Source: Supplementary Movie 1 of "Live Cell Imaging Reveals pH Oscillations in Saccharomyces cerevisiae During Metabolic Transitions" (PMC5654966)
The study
The authors express fluorescent pH sensors in Saccharomyces cerevisiae (BY4741), hold the cells under a hydrogel pad, change their nutrients or add chemicals, and follow cytoplasmic pH in single cells.

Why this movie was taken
The file has no descriptive caption, so its exact place in the paper is unsure. It most likely shows a field of cells under an agarose pad given glucose, which is dropped on top of the pad and takes about 5 min to diffuse to the cells. The moment of addition is not marked on the two frames seen, and another treatment cannot be excluded. Green is most likely super ecliptic pHluorin (SEP), brighter when the cytoplasm is more alkaline; the faint grey-magenta tint may be mRuby2, the expression reference in the SEP-mRuby2 fusion. Sensor level varies between cells. Single panel; printed clock (read as h:min:s) from 00:00:04 to 00:51:00, about 4 s per frame, though about half the frames appear to be repeats. No scale bar.

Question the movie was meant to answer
How does cytoplasmic pH in individual yeast cells behave over time, and do cells in the same field behave alike?

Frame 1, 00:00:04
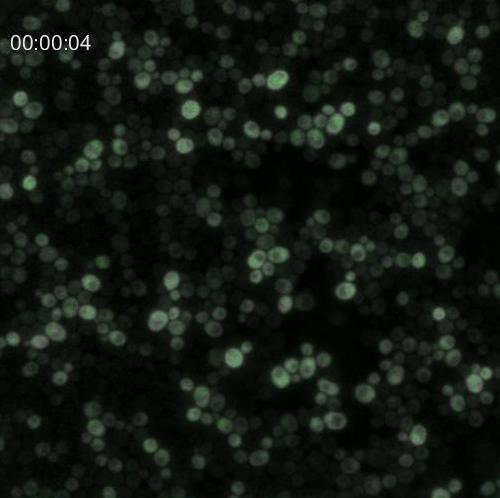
These budding yeast cells carry a pH sensor in their cytoplasm, and how well each cell holds that pH depends on its energy supply. In yeast generally, the plasma-membrane ATPase Pma1 spends ATP to pump protons out, while the V-ATPase loads them into the vacuole. With plentiful glucose, the cytoplasm stays near neutral. Starvation slows both pumps and the cytoplasm acidifies. Restoring glucose typically causes a brief further acidification, as sugar phosphorylation and early glycolysis release protons, before Pma1 is activated and pH recovers. The experiment probably tests this response, asking whether neighbours follow it together.

Here the sensor fills the cytoplasm and is weaker in rounded internal areas, probably vacuoles, which SEP does not enter and whose acidity would quench it anyway. Several large cells touch smaller ones, probably buds or recent daughters, so the population was likely dividing before or during mounting.

SEP is modest in most cells, and its balance with the probable mRuby2 reference looks fairly even, with a few cells tilted toward SEP. That would fit a somewhat acidic, energy-limited cytoplasm, but without calibration it is only a guess. The wide brightness range mostly reflects sensor level and focus, so each cell's change over time will be more informative than its starting brightness.

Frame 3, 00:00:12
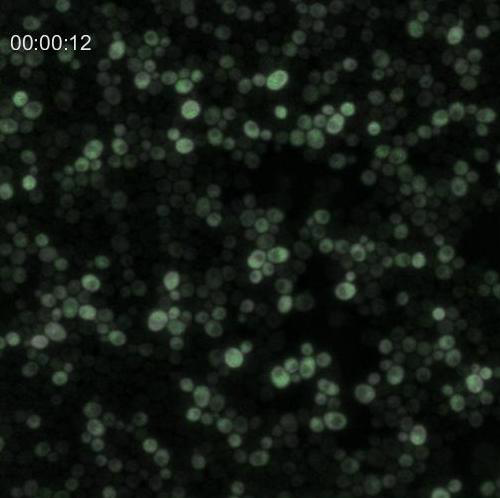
The cells may be starting to lose protons from the cytoplasm together, but the change is too small to call. SEP is about 5% higher than at 00:00:04 in the typical cell and higher in more than four cells in five, touching neighbours included, while the probable mRuby2 reference stays level. A direction shared this widely is not random noise in single cells. It could be a slight alkalinization, or one frame-wide step in how the movie was recorded or compressed, and only a continued rise would separate the two.

If it is a pH change, proton pumping is slightly ahead of proton production and leak. If glucose was added around the start, it would probably still be diffusing through the pad, so a full nutrient response is not expected yet. The cells also hold their positions and outlines, and the sensor-poor, probable vacuoles persist, so each cell can serve as its own baseline for later changes.

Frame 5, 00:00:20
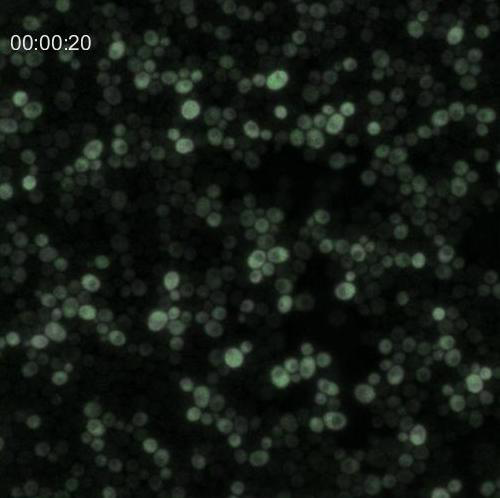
The cells still show no pH response that stands clear of the noise. SEP looks a touch weaker relative to the probable mRuby2 reference in many cells, including several of the brightest, while a few barely change. A shared drop in SEP is the direction early acidification would take, but this one is about as small as the earlier frame-to-frame colour flicker, and video compression could shift many cells at once. It would count as acidification only if it continued and deepened over the next minutes.

Holding pH steady for some 20 seconds is a weak test of these cells. Cytoplasmic buffering by phosphate and protein side chains probably absorbs small mismatches between proton production and pumping, so even a real change in Pma1 activity might take longer to show. Bright and dim neighbours keep their ranking, as expected if sensor level, which cannot change this fast, sets most of the difference between them.

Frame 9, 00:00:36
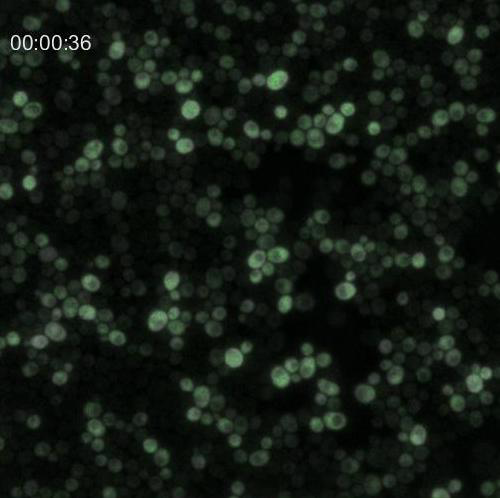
Most cells are probably becoming slightly more alkaline. SEP is about 6% higher than 16 seconds ago in nine cells out of ten, including the brightest, and about 10% higher than at 00:00:04 in nearly all of them, while the probable mRuby2 reference is unchanged. The small dip at 00:00:20 was therefore not the start of acidification.

A real rise in SEP means net proton removal from the cytoplasm, most likely through more Pma1 activity. Single frames still jump by several percent across all cells at once, so the size is uncertain, but the level is now above both the first frame and the last peak. If glucose was added at the start of the recording, this is earlier than diffusion through the pad would suggest. The cells may instead be recovering from mounting, responding to illumination, or meeting glucose added before recording began. The sensor-poor, probable vacuoles stay distinct, with no sign that cytoplasmic sensor is entering them.

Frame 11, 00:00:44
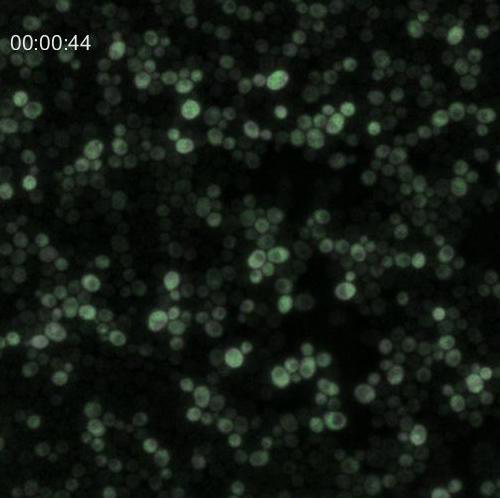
The cells slip back a little but remain slightly more alkaline than at the start. SEP falls by about 4% since 00:00:36 in most cells, bright and dim alike, and is still about 6% above 00:00:04 in the typical cell. Touching neighbours mostly move together here, which points to a frame-wide fluctuation rather than separate decisions by single cells. Over the first 40 seconds the underlying drift is upward in about nine cells out of ten, so a slow alkalinization remains likely, with a size close to the flicker it sits on.

One large cell shows sensor mostly in a crescent beside its probable vacuole. That unevenness probably reflects the vacuole displacing cytoplasm, plus colour blotching from compression, rather than a pH gradient, because mobile buffers and diffusion should even out proton differences across a yeast cell within seconds.

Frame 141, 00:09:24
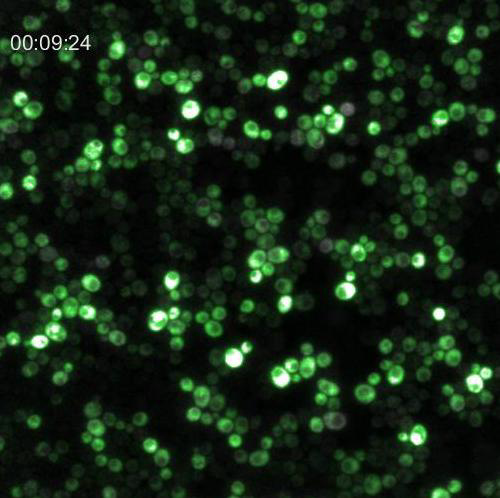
Most cells have made their cytoplasm much more alkaline, and many have begun to oscillate. SEP climbs to about 1.4 times its starting level by 3 minutes, pauses until about 4.5 minutes while many cells dip, then climbs again to about 1.9 times near 8 minutes, with the reference nearly level. The pause and second climb fit glucose arriving by diffusion, briefly acidifying cells and then fuelling Pma1; wild-type yeast given glucose show such a transient drop (PMC7593968). The addition is unmarked, and the first climb has no clear cause.

From about 4 to 6 minutes, roughly a third of the cells enter repeated cycles of acidification and recovery, at first about 47 seconds long and without common phase. The more elongated large cell in the central cluster is lowest at 00:08:52 and restored by 00:09:00; another large cell, below the neighbouring group, is low at 00:08:28 and again at 00:09:24, beside a steady neighbour. The reference remains in dimmed cells, arguing against sensor loss. Glycolytic oscillation is the leading explanation: in other work it has a period near 40 seconds and carries intracellular pH with it (PMC5701229). Such rapid swings show that buffering does not make pH changes slow to appear.

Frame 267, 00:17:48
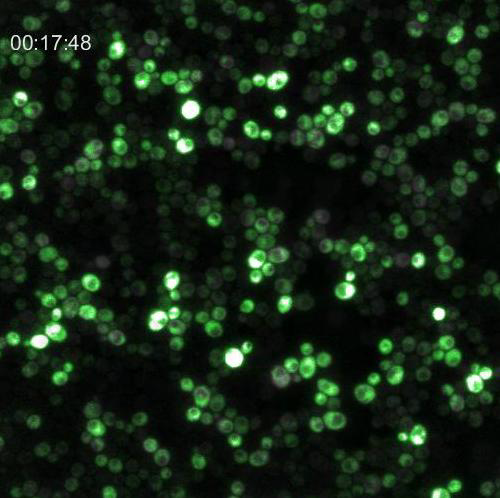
The cells remain more alkaline than in the first minute, and fewer of them now oscillate. About a third were rhythmic at 5–10 minutes and about a sixth are by 15–20, with the typical period shortening from about 47 to 37 seconds. The large cell at the end of its group keeps cycling: low at 00:17:08, restored by 00:17:16 and low again at 00:17:48. Its larger oval neighbour, which cycled between about 6 and 14 minutes, has become steady at high SEP. The large cell that was dim at 00:09:24 still cycles, with smaller swings.

The end cell's outline and reference tint survive every trough, which argues for reversible acidification rather than lysis. Repetition for more than ten minutes means this is not a one-time response to glucose. Cells that stop do so near the top of their range, so pumping still works; probably the feedback inside their metabolism has moved out of its oscillating range. In other work glycolytic oscillations in yeast are likewise long-lasting but transient in batch conditions (PMC3439430). Typical SEP has fallen about 10% since 00:09:24 with the reference unchanged, so mild acidification or bleaching of SEP could both contribute.

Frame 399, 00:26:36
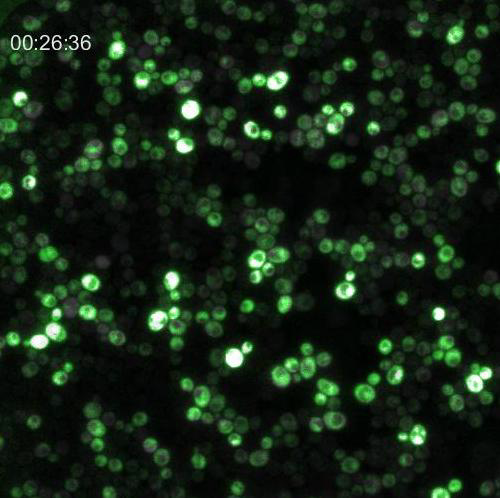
A minority of cells still oscillate, while others have settled at a steady, mostly alkaline pH. The large end cell is high at 00:25:48, lowest at 00:26:04 and nearly back by 00:26:20, in a rhythm of about 41 seconds. A cell near the central cluster is low at 00:26:12 and regains SEP by 00:26:36. The elongated cell in the central cluster and the large cell that was dim at 00:09:24 stopped cycling by about 24 minutes and now hold steady SEP.

The oval and the small bright cell touching the end cell do not follow it. One tiny cell does: it dims and recovers with the end cell cycle after cycle, far more than stray light could explain. It is probably its bud, with the two cytoplasms still joined, so shared cytoplasm rather than contact would set the rhythm.

The end cell's fall and recovery each take about 16 seconds. This even shape gives no sign of a sudden proton leak; alternating proton production and pumping, as glycolytic flux and ATP rise and fall, would fit it better, though SEP cannot show either. Typical SEP is close to its 00:17:48 level. The brightest cells are near saturation and could hide small dips.

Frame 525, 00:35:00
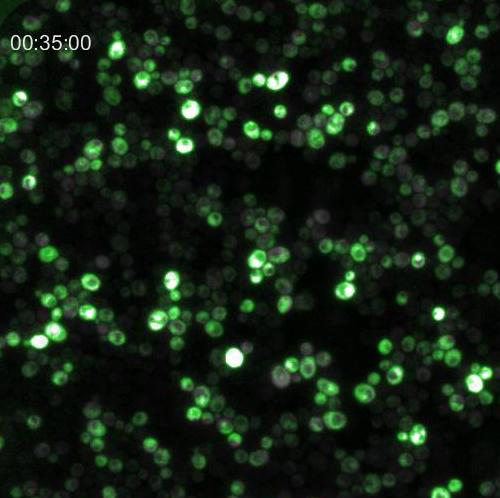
Cells start and stop oscillating independently, and touching neighbours now do so out of phase. The oval cell, steady since about 15 minutes, resumed cycling near 28 minutes, now about every 36 seconds. The large end cell keeps its slower rhythm of about 42 seconds: low at 00:34:20, restored by 00:34:44 and low again at 00:35:00. The oval is low at 00:34:44, just as the end cell peaks, and mostly restored at 00:35:00. Opposite phases and unequal periods rule against a shared external trigger; each cell runs its own cycle. In other work, adjacent yeast cells at low density also keep separate glycolytic frequencies (PMC3439430).

Not every low-pH state is a trough. The small cell touching the saturated one loses most of its SEP within 16 seconds after 00:31:40, rebounds partly by 00:32:20, then sinks by about 00:33:30 to a level below its starting one and stays there. Its reference tint persists, so sensor is retained while pH control probably fails. If the pair are mother and daughter, their cytoplasms have probably separated, though saturation could hide changes in the larger cell. Typical SEP has fallen about 9% since 00:26:36, so the field is a little less alkaline or SEP is bleaching.

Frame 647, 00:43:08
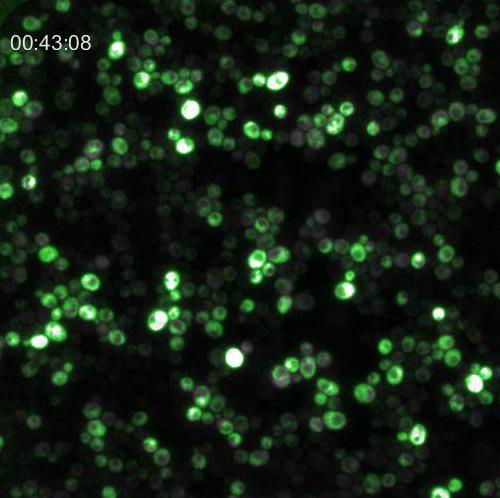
The oscillating cells keep their own rhythms, so neighbours pass in and out of step. The large end cell and the oval, opposite at 00:35:00, now fall almost together: both hold strong SEP at 00:42:44, both have lost most of it by 00:43:00, and both are partly restored at 00:43:08. Over this interval the end cell repeats about every 44 seconds and the oval about every 36, a mismatch that should bring them together roughly every three minutes without any coupling. The bright small cell between them stays steady, and two smaller cells beside the oval are low while the large ones are high.

One of those smaller cells had been steady since about 11 minutes and begins cycling again near 42 minutes, so the ability to oscillate is not lost for good. About a sixth of the cells are rhythmic, the same share as 25 minutes earlier, which implies a self-sustained cycle with cells leaving and entering it. The small cell beside the saturated one remains dim, strengthening the case for a lasting low-pH state there. Typical SEP has barely changed since 00:35:00.

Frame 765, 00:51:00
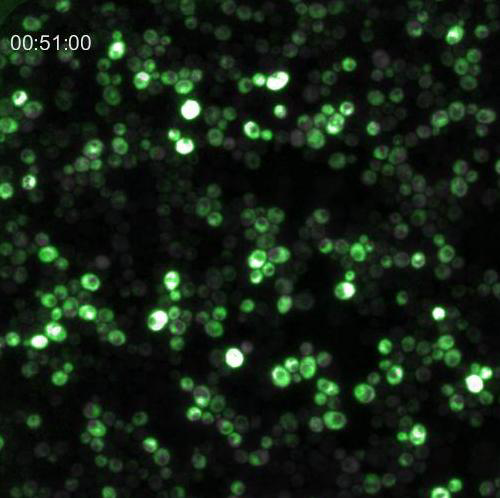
The cells end the movie mostly more alkaline than they began, with about a fifth of them still oscillating on separate schedules. The large end cell is bright at 00:50:20, partly acidified at 00:50:28, lowest at 00:50:36, about half restored at 00:50:44 and bright by 00:50:52. Fall and recovery are equally paced, as in its earlier cycles, which fits a smooth swing between proton production and pumping better than a sudden leak.

The oval is lowest slightly later, at 00:50:44, and both smaller cells beside it lose SEP at 00:51:00 while the large ones are bright. Near-synchrony therefore recurs without including the whole group, as expected when cells with periods of about 46 and 39 seconds drift past each other; no steady phase relation ties the two large cells. The tiny cell beside the end cell still follows it, consistent with joined cytoplasm.

Typical SEP holds its 00:43:08 level. The small cell beside the saturated one remains dim. Sharing a field evidently does not give these cells one pH behaviour.

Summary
These yeast cells set cytoplasmic pH by balancing proton production and influx against pumping, in yeast generally by Pma1 at the plasma membrane and the V-ATPase into the vacuole. SEP rises from the first minute, to about 1.4 times its starting level by 3 minutes, pauses until about 4.5 minutes while many cells dip, then reaches about 1.9 times near 8 minutes. The reference stays nearly level. The pause and second rise fit glucose diffusing in, briefly acidifying the cells and then energizing Pma1; the addition is unmarked and the first rise unexplained.

From about 4 to 6 minutes roughly a third of about 400 cells begin regular pH oscillations without common phase. By 15 minutes about a sixth are rhythmic, a share that holds to the end. Typical periods shorten from about 47 to 38 seconds, and fall and recovery take about equal time. Typical SEP declines slowly after 8 minutes, to about 1.4 times the start, through mild acidification, bleaching or both. Glycolytic oscillation is the leading explanation: in other work it has a period near 40 seconds and carries intracellular pH (PMC5701229). This movie measures only pH.

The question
Cytoplasmic pH in individual cells is dynamic, and cells in one field do not behave alike. Most share the early rise (compare 00:00:04 with 00:09:24). On top of it, some oscillate, some hold steady, some stop or restart, and a few drop to low pH. The large end cell and its oval neighbour, opposite at 00:35:00 and together at 00:43:08, show this best: their periods near 44 and 36 seconds differ, so they drift past each other without locking.

The movie answers clearly that behaviour is heterogeneous and often rhythmic, but only partly how pH behaves: SEP is uncalibrated, the brightest cells saturate, timing was read at 8-second steps, and the cause is not shown.

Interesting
First, oscillation switches on and off in single cells. The oval cycles from about 6 to 14 minutes, stays steady, then resumes near 28; a smaller neighbour stops by about 11 and resumes near 42. Cells may cross in and out of an oscillating range as glucose supply or ATP demand changes. The switching is certain, the mechanism a guess. Test with NADH or ATP imaged beside pH, and with reduced Pma1 or V-ATPase activity.

Second, a tiny cell follows the large end cell for the whole oscillation, while other touching cells keep their own phase. It is probably an attached bud sharing cytoplasm, so loss of synchrony could mark separation of mother and daughter. Synchrony is certain, the bud reading probable. Test with a septum marker.

Third, some cells collapse abruptly. The small cell beside the saturated one drops after 00:31:40, rebounds once and stays low. A small dim cell on the kymograph drops near 30 minutes after cycling early, but partly recovers from about 45 minutes, so a collapse need not be death. Another cell there alkalinizes only from about 9 minutes, later than close neighbours, which argues against glucose diffusion alone. Test with an ATP sensor, a viability dye and regrowth.

